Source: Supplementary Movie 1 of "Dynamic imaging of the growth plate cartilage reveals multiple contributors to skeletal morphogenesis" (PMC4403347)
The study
The authors culture metacarpals (forelimb long-bone cartilage) from bird embryos, film the live tissue in 3D over time, and ask which cell behaviours contribute to the shaping of the cartilage.

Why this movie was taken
It is the overview recording of the chick metacarpal. The forelimb bud was injected at embryonic day 3 with a GFP-carrying avian retrovirus, and the metacarpal was dissected at day 8 and held in an agarose groove. There is no drug treatment. Green is cytoplasmic GFP, carried by nearly all cartilage cells; the dark space between cells is taken as extracellular matrix. Single panel, one end of the metacarpal, by two-photon microscopy (1 µm optical sections, 193 µm thickness). The view covers the lower resting zone, the whole proliferative zone and the upper prehypertrophic zone; these are not labelled in the frames. Cells on the tissue surface are perichondrium. One stack per hour; printed clock 0 to 55 h. Scale bar 50 µm. Whether each frame is a projection or a 3D rendering is not stated.

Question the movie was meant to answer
Do the positions and spacing of the cells, and the shape of the tissue, change during culture, and if so when and in which directions?

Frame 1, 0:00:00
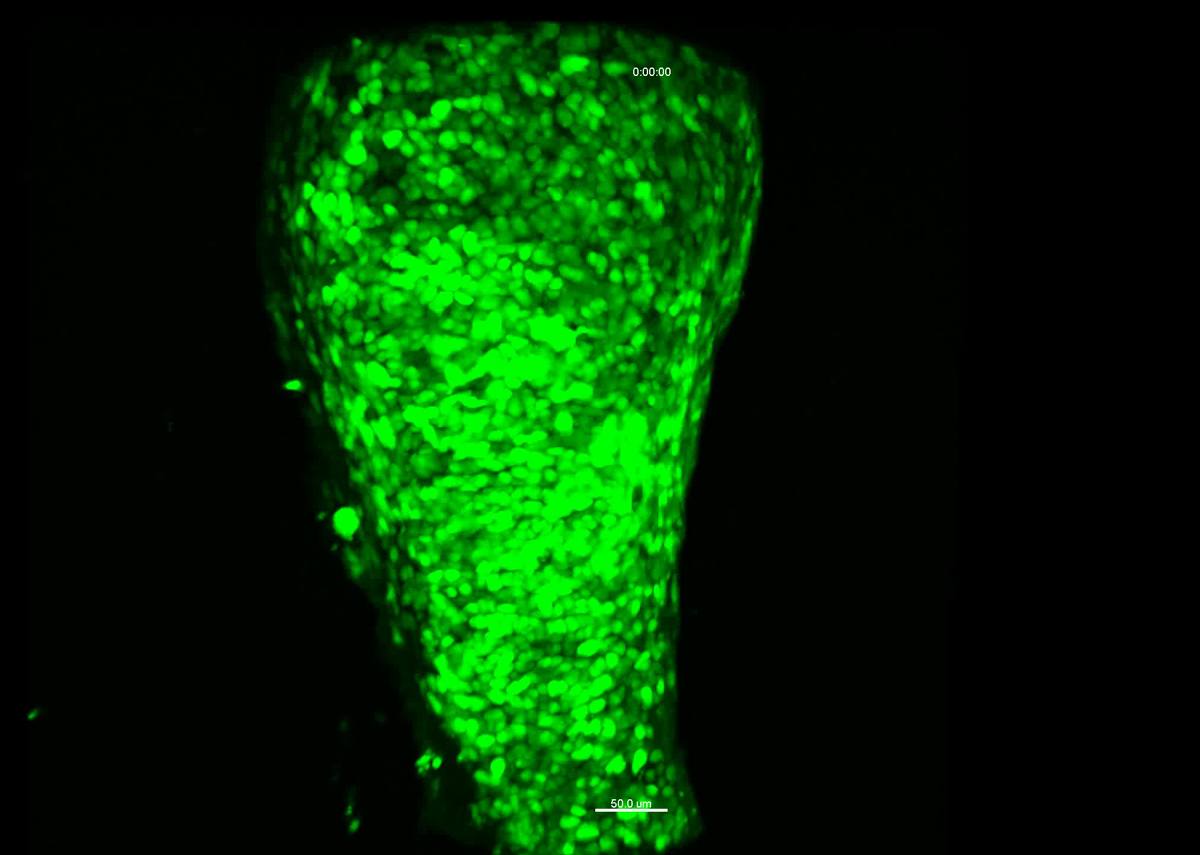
This embryonic metacarpal is a cartilage template whose chondrocytes pass through successive states along its length. In growth plates generally, round resting cells supply flat proliferative cells, which divide, secrete collagen II and aggrecan, then exit the cycle and enlarge as they become prehypertrophic. The swelling, hydrated matrix pushes cells apart, while the perichondrium signals to the cartilage and may restrain its widening. Growth can therefore come from cell number, cell volume, matrix or rearrangement, and filming cell positions over 55 h should help show which of these act, when, and along which axis.

At the start, these zones are already in place. The broad end, about 340 µm across, holds roundish cells without obvious alignment, probably resting zone. Along the tapering shaft, many cells are flattened across the long axis, as expected of proliferative chondrocytes, though not yet stacked in neat columns. Toward the narrow end, cells look rounder and more separate, probably approaching prehypertrophy. Slender perichondrial cells line the flanks, running lengthwise. Chondrocytes are crowded, with only thin dark matrix seams between most of them, although overlap in depth could hide some matrix. Uneven GFP probably reflects differing viral expression; the brightest patches may be clones, but they don't mark a zone.

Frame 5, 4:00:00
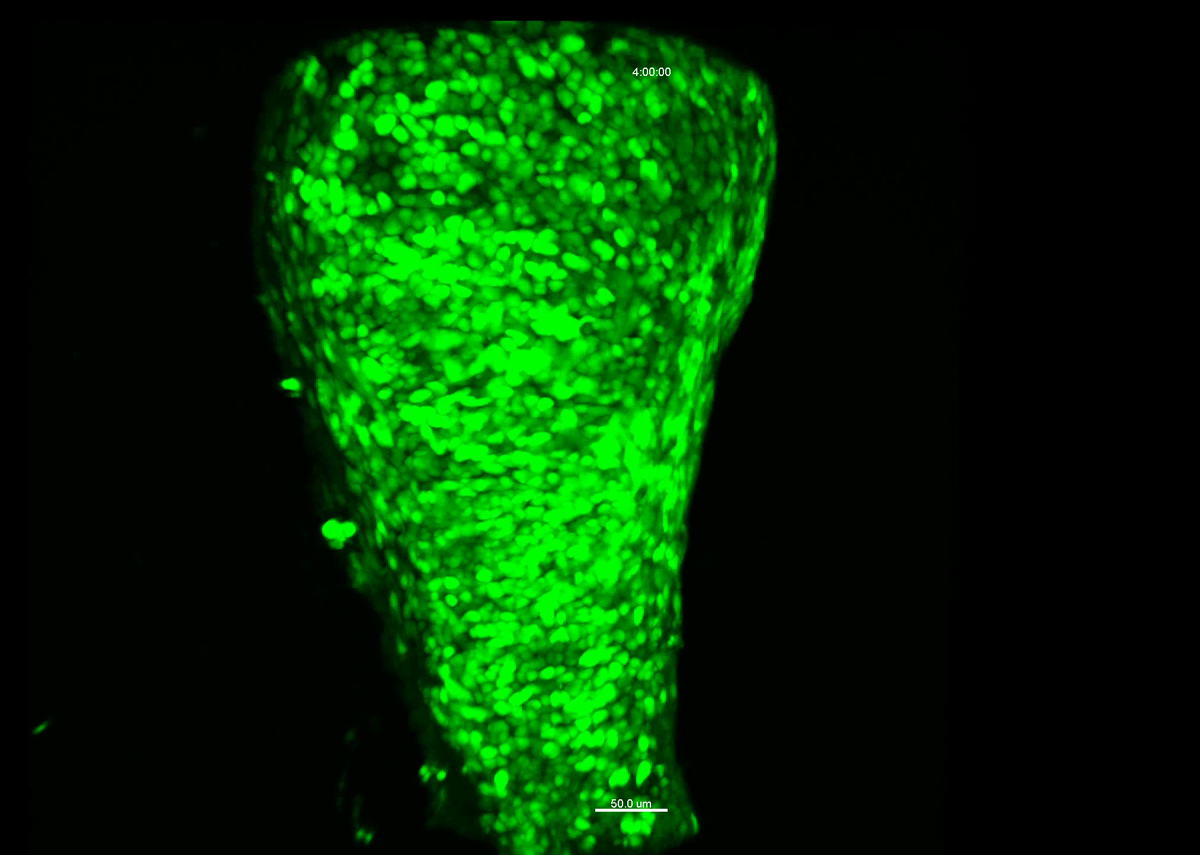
The cartilage has started to expand, and the direction differs along the bone. Chondrocytes near the broad end shift outward along the axis by about 12 µm while those toward the narrow end shift about 8 µm the opposite way, so cells spread apart lengthwise by roughly 5% in 4 h; opposite motion rules out simple drift. Cells also separate sideways by about 4–5% through the broad end and upper shaft, about 2% lower in the shaft and hardly at all near the narrow end. Growth is therefore close to equal in both in-plane directions among the rounded cells, but increasingly longitudinal among the flattened ones, whose axial stretch reaches 5–8%.

Bright clusters keep their shapes and neighbours as they move apart, which suggests chondrocytes are carried by expanding tissue rather than migrating as groups; pairs of cells changing places would be harder to see. At this speed, matrix deposition and cell enlargement are likelier drivers than division, although swelling after dissection could contribute. The lower shaft's perichondrium may help resist widening there, but this movie can't test that. On one flank, a large round surface cell, about 19 µm across, becomes lobed from about 2 h, perhaps by blebbing or division.

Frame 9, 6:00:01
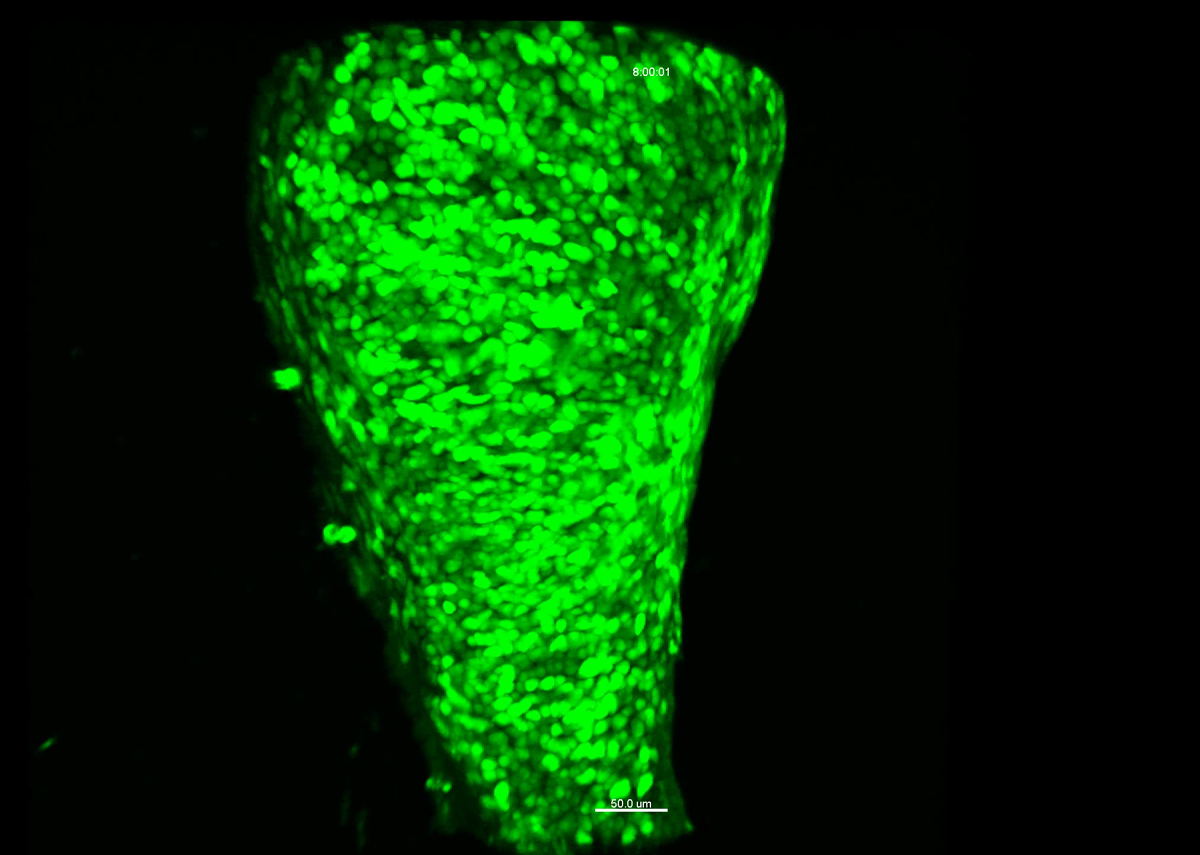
At the printed clock of 8 h, the cartilage is still growing at nearly the same lengthwise pace. Recognisable chondrocytes near the two ends have moved apart by about another 4% in 4 h. Cells have separated sideways by about 3% in the broad end and 2–3% in the upper shaft, but only 1–2% lower down, so widening is slowing while lengthening holds. Sustained growth makes brief swelling after dissection a weaker explanation, though it doesn't exclude it.

Lengthening is uneven. Landmarks bracketing the flattened, probably proliferative cells have separated by about 6%, against 2–3% among rounder cells nearer either end, so the shaft seems to drive most of the elongation. Clusters there largely keep their neighbours, with no obvious large-scale intercalation. Flattened cells lie across the axis, so new matrix or added cell thickness between them would probably push tissue lengthwise. The dark seams haven't clearly widened enough to separate these contributions, and divisions can't be counted reliably in this crowded view. The lobed surface cell resolves into two rounded bodies by about 7 h, through division or fragmentation.

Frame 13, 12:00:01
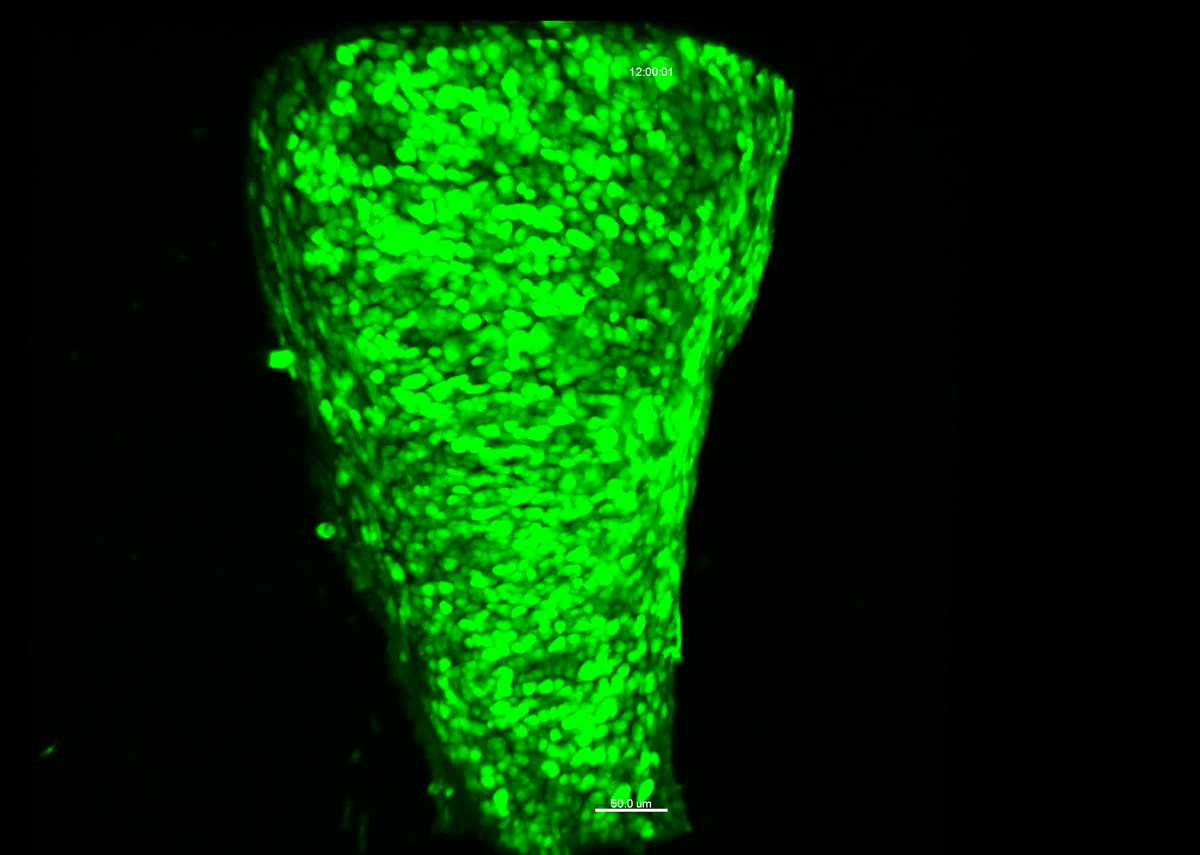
The cartilage keeps elongating over these 4 h, but cells now separate sideways by little more than 1% at nearly every level, so growth is becoming more strongly longitudinal. Recognisable chondrocytes near the two ends separate by roughly another 3–4%. One explanation is that the matrix is swelling less or meeting more sideways resistance, but expansion into depth could be hidden here.

Chondrocytes move outward further the nearer they lie to the broad end, while those toward the narrow end shift slightly the other way, as expected if expansion is spread through the tissue rather than confined to one edge. The shaft still stretches much more than the broad end, about 4–5% against about 1%, and the peak now lies lower among the flattened cells. Irregular clusters of flattened chondrocytes keep their outlines and neighbours, again arguing against large-scale intercalation. Matrix secretion and cell enlargement remain likely drivers; a contribution from division is unresolved.

On the perichondrium, a surface cell on one flank travels about 13 µm toward the broad end, ahead of nearby cartilage, and trails a process at about 10–11 h, suggesting migration. Farther down, the double rounded body loses one of its lobes in the last hour, probably by detachment or fragmentation.

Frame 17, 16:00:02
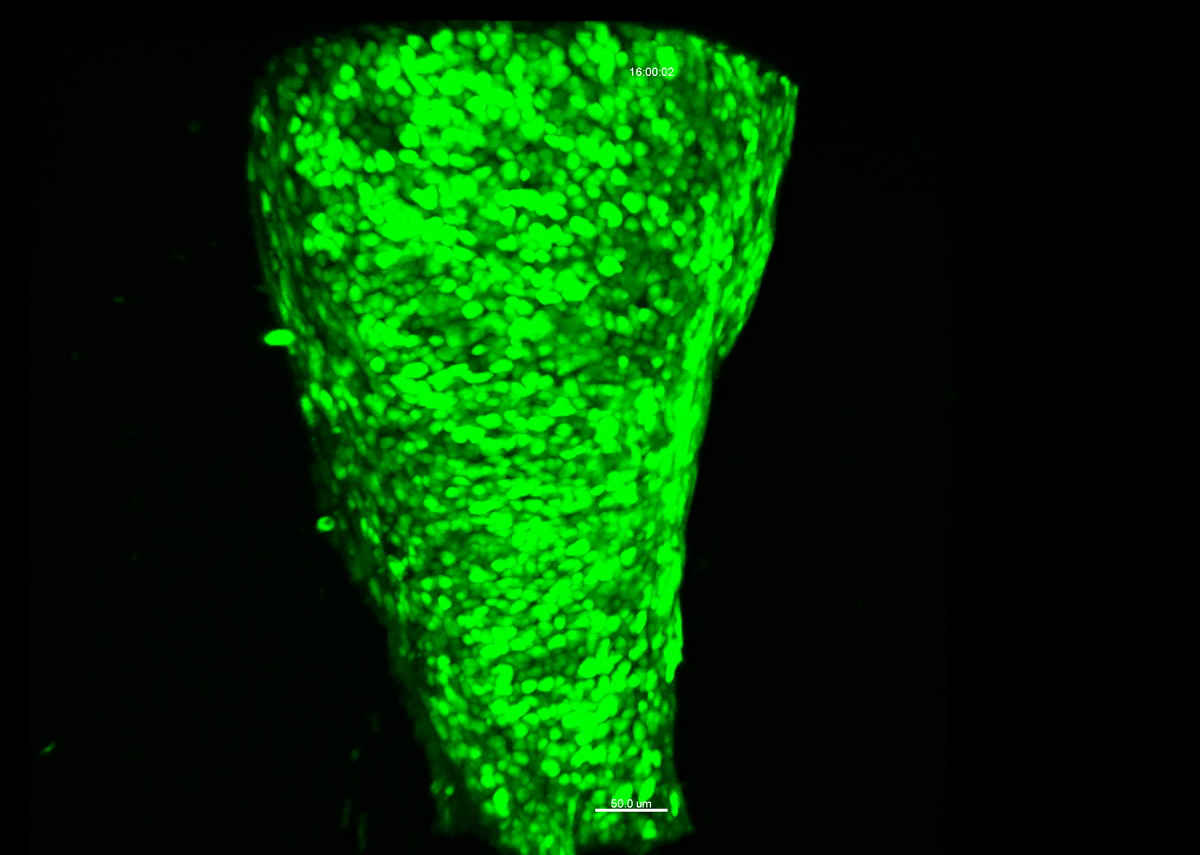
The cartilage is still elongating but has clearly slowed, to roughly 2% over these 4 h, and the flattened shaft cells account for most of it. Landmarks bracketing those cells separate by about 2–3%, against less than 1% among the rounder chondrocytes, which are largely carried outward together. Cells separate sideways by only about half a percent in both broad end and shaft, so growth is mainly longitudinal. Chondrocyte clusters keep their outlines and neighbours, consistent with matrix or cell volume added between cells rather than intercalation.

The perichondrium moves less uniformly. One surface cell travels toward the broad end about 15 µm, nearly twice as far as the cartilage beside it, and elongates in the last hour. Just shaftward of it, most perichondrial cells move only with the cartilage, but a faint elongated cell at the edge shortens and brightens in that hour, probably by contracting or turning. The surface layer may be loosening or some of its cells migrating, but the shaft beneath hardly widens, so any weakening of its restraint isn't evident yet.

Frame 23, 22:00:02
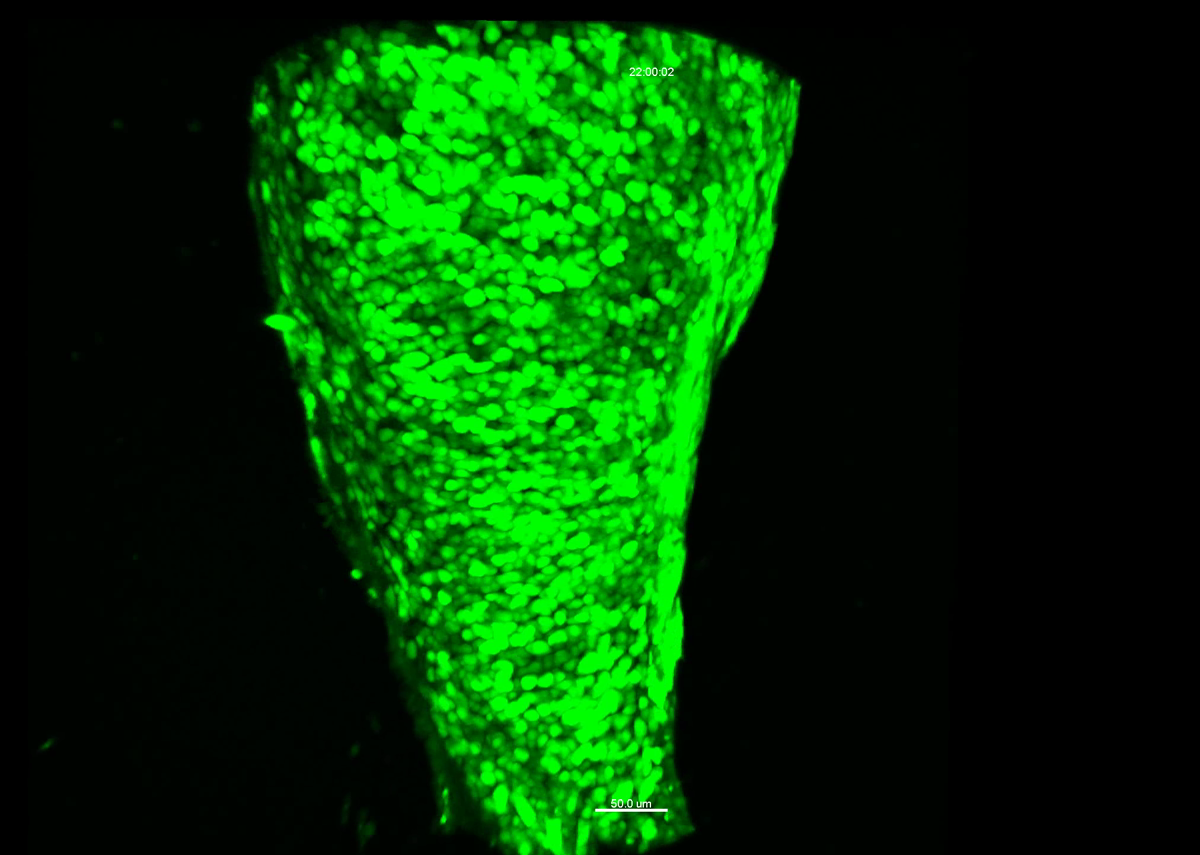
Elongation has slowed but still comes mainly from the shaft. Recognisable chondrocytes near the two ends separate by only about 1.5–2% over 6 h, roughly half the previous rate. The flattened cells contribute most of this, stretching by about 2%, while the rounded cells move outward almost as a block and separate sideways by less than 1%. Clusters keep their neighbours, so large-scale intercalation remains unlikely. Matrix addition or cell enlargement may be tapering, through declining culture health, fading post-dissection swelling or growing mechanical resistance; this movie can't distinguish these.

The perichondrium remains more active. On one flank, the surface cell followed earlier moves another 10 µm or so outward and flattens, while shaftward of it a slender cell stretches out lengthwise over the first few hours, suggesting spreading or migration. Farther down that flank, the rounded surface body shrinks hour by hour and fades by the last hour, which fits death better than sudden detachment. On the opposite flank, bright perichondrial cells extend roughly 30 µm toward the narrow end, against the cartilage's motion, so they are probably spreading. Near the narrow end, several cells also become long and axially aligned, probably by migrating or spreading; the recorded volume ends there, so this need not be a cut surface.

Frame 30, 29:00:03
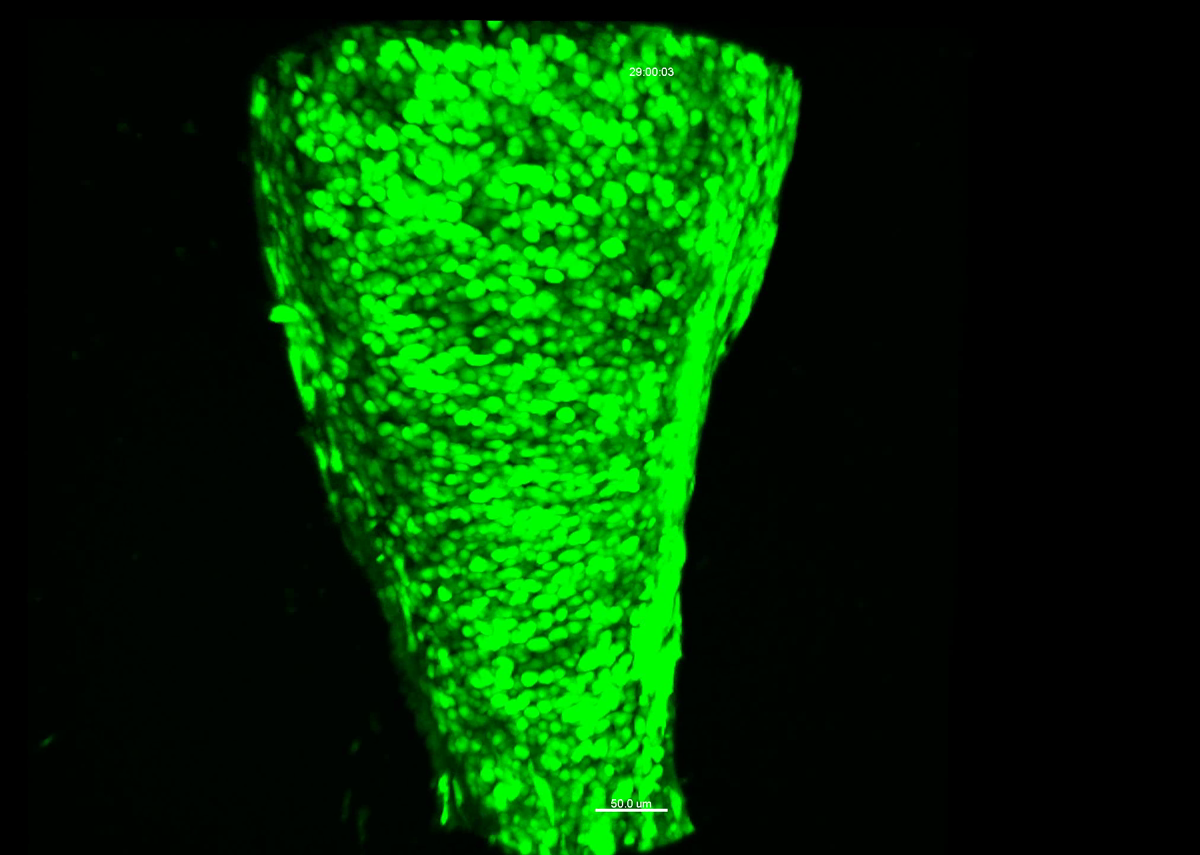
The cartilage is still lengthening, but at its slowest so far. Recognisable chondrocytes near the two ends separate by only about 1–1.5% over 7 h, while sideways separation is about half a percent and the outline is essentially unchanged. Displacement fades gradually, from roughly 7 µm among the rounded cells to about 2 µm near the narrow end. The flattened shaft cells probably still stretch a little more than the rounded ones, at about 1.5% against less than 1%. Chondrocyte clusters keep their neighbours, so the remaining growth probably still comes from matrix or cell volume rather than intercalation.

The perichondrium is remodelling faster than the cartilage. Below the surface cell followed earlier, which now moves about as far as nearby cartilage, a long cell comes to lie along the edge within 2–3 h. Farther down, shorter cells replace the slender one, through migration, rounding or perhaps division. On the opposite flank near the narrow end, the perichondrial layer broadens over the cartilage by about 26 h and keeps extending toward the narrow end, probably by cells spreading or gathering. None of this visibly alters shaft width.

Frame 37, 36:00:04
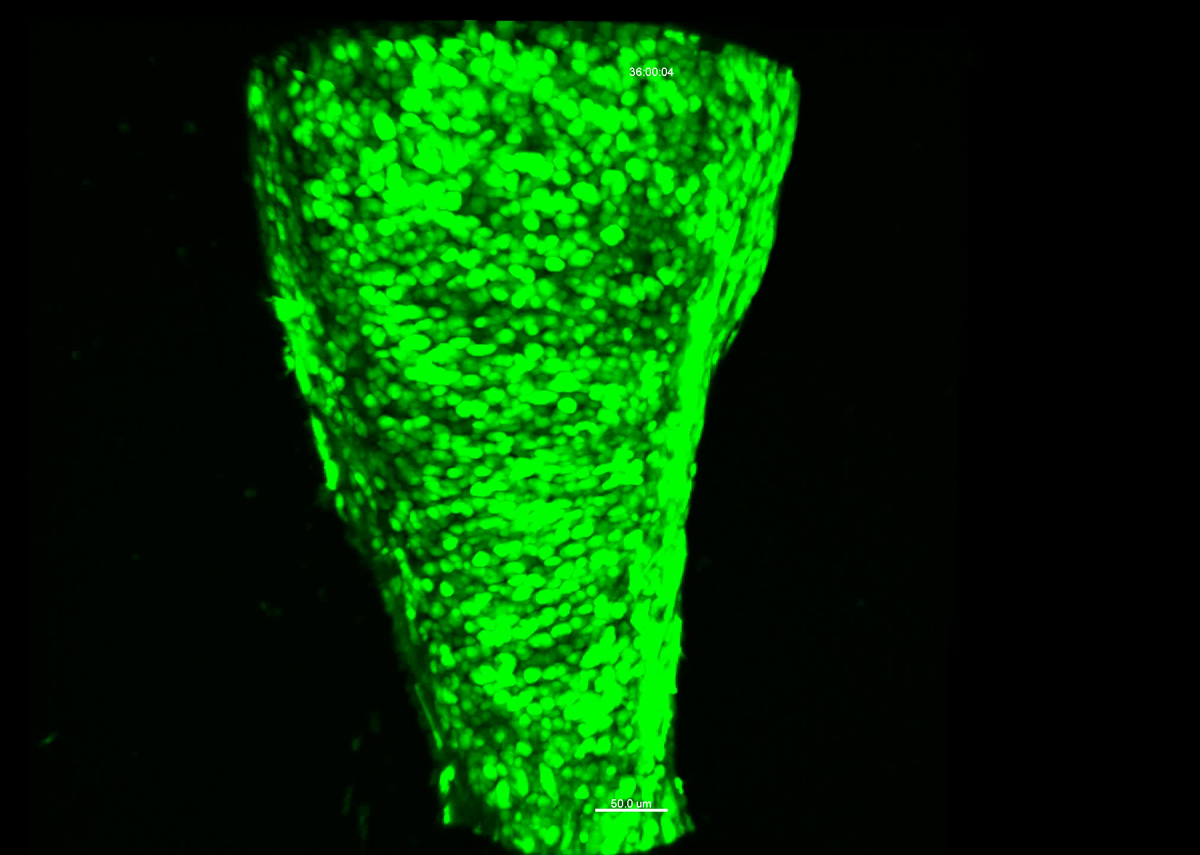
The cartilage is still elongating by only about 1–2% over 7 h, but it has stopped slowing: its lowest rates, near 0.15% an hour, fall at the start of this interval and the last hours run slightly faster. Cells separate sideways by only about half a percent. The rounded chondrocytes travel outward nearly as a block, about 8 µm, against roughly 2–3 µm toward the narrow end. Most of that difference arises among the flattened shaft cells, which stretch by about 2%. Individual bright chondrocytes and clusters keep their neighbours and shapes, which fits slow addition of matrix or cell volume rather than intercalation, and argues against widespread cell death as the cause of the slow growth.

The perichondrium continues to remodel. The surface cell followed earlier moves only about 3–4 µm, half as far as adjacent cartilage, so it is not simply carried along. Shaftward, short surface cells are replaced by a long axial spindle by about 34 h, probably through spreading or merging outlines of adjacent cells. By the last hour, the followed cell becomes ragged, with projections also appearing just shaftward, and a thin process appears near the narrow end. These suggest protrusive, probably migratory cells, although blebbing or early damage could also look ragged.

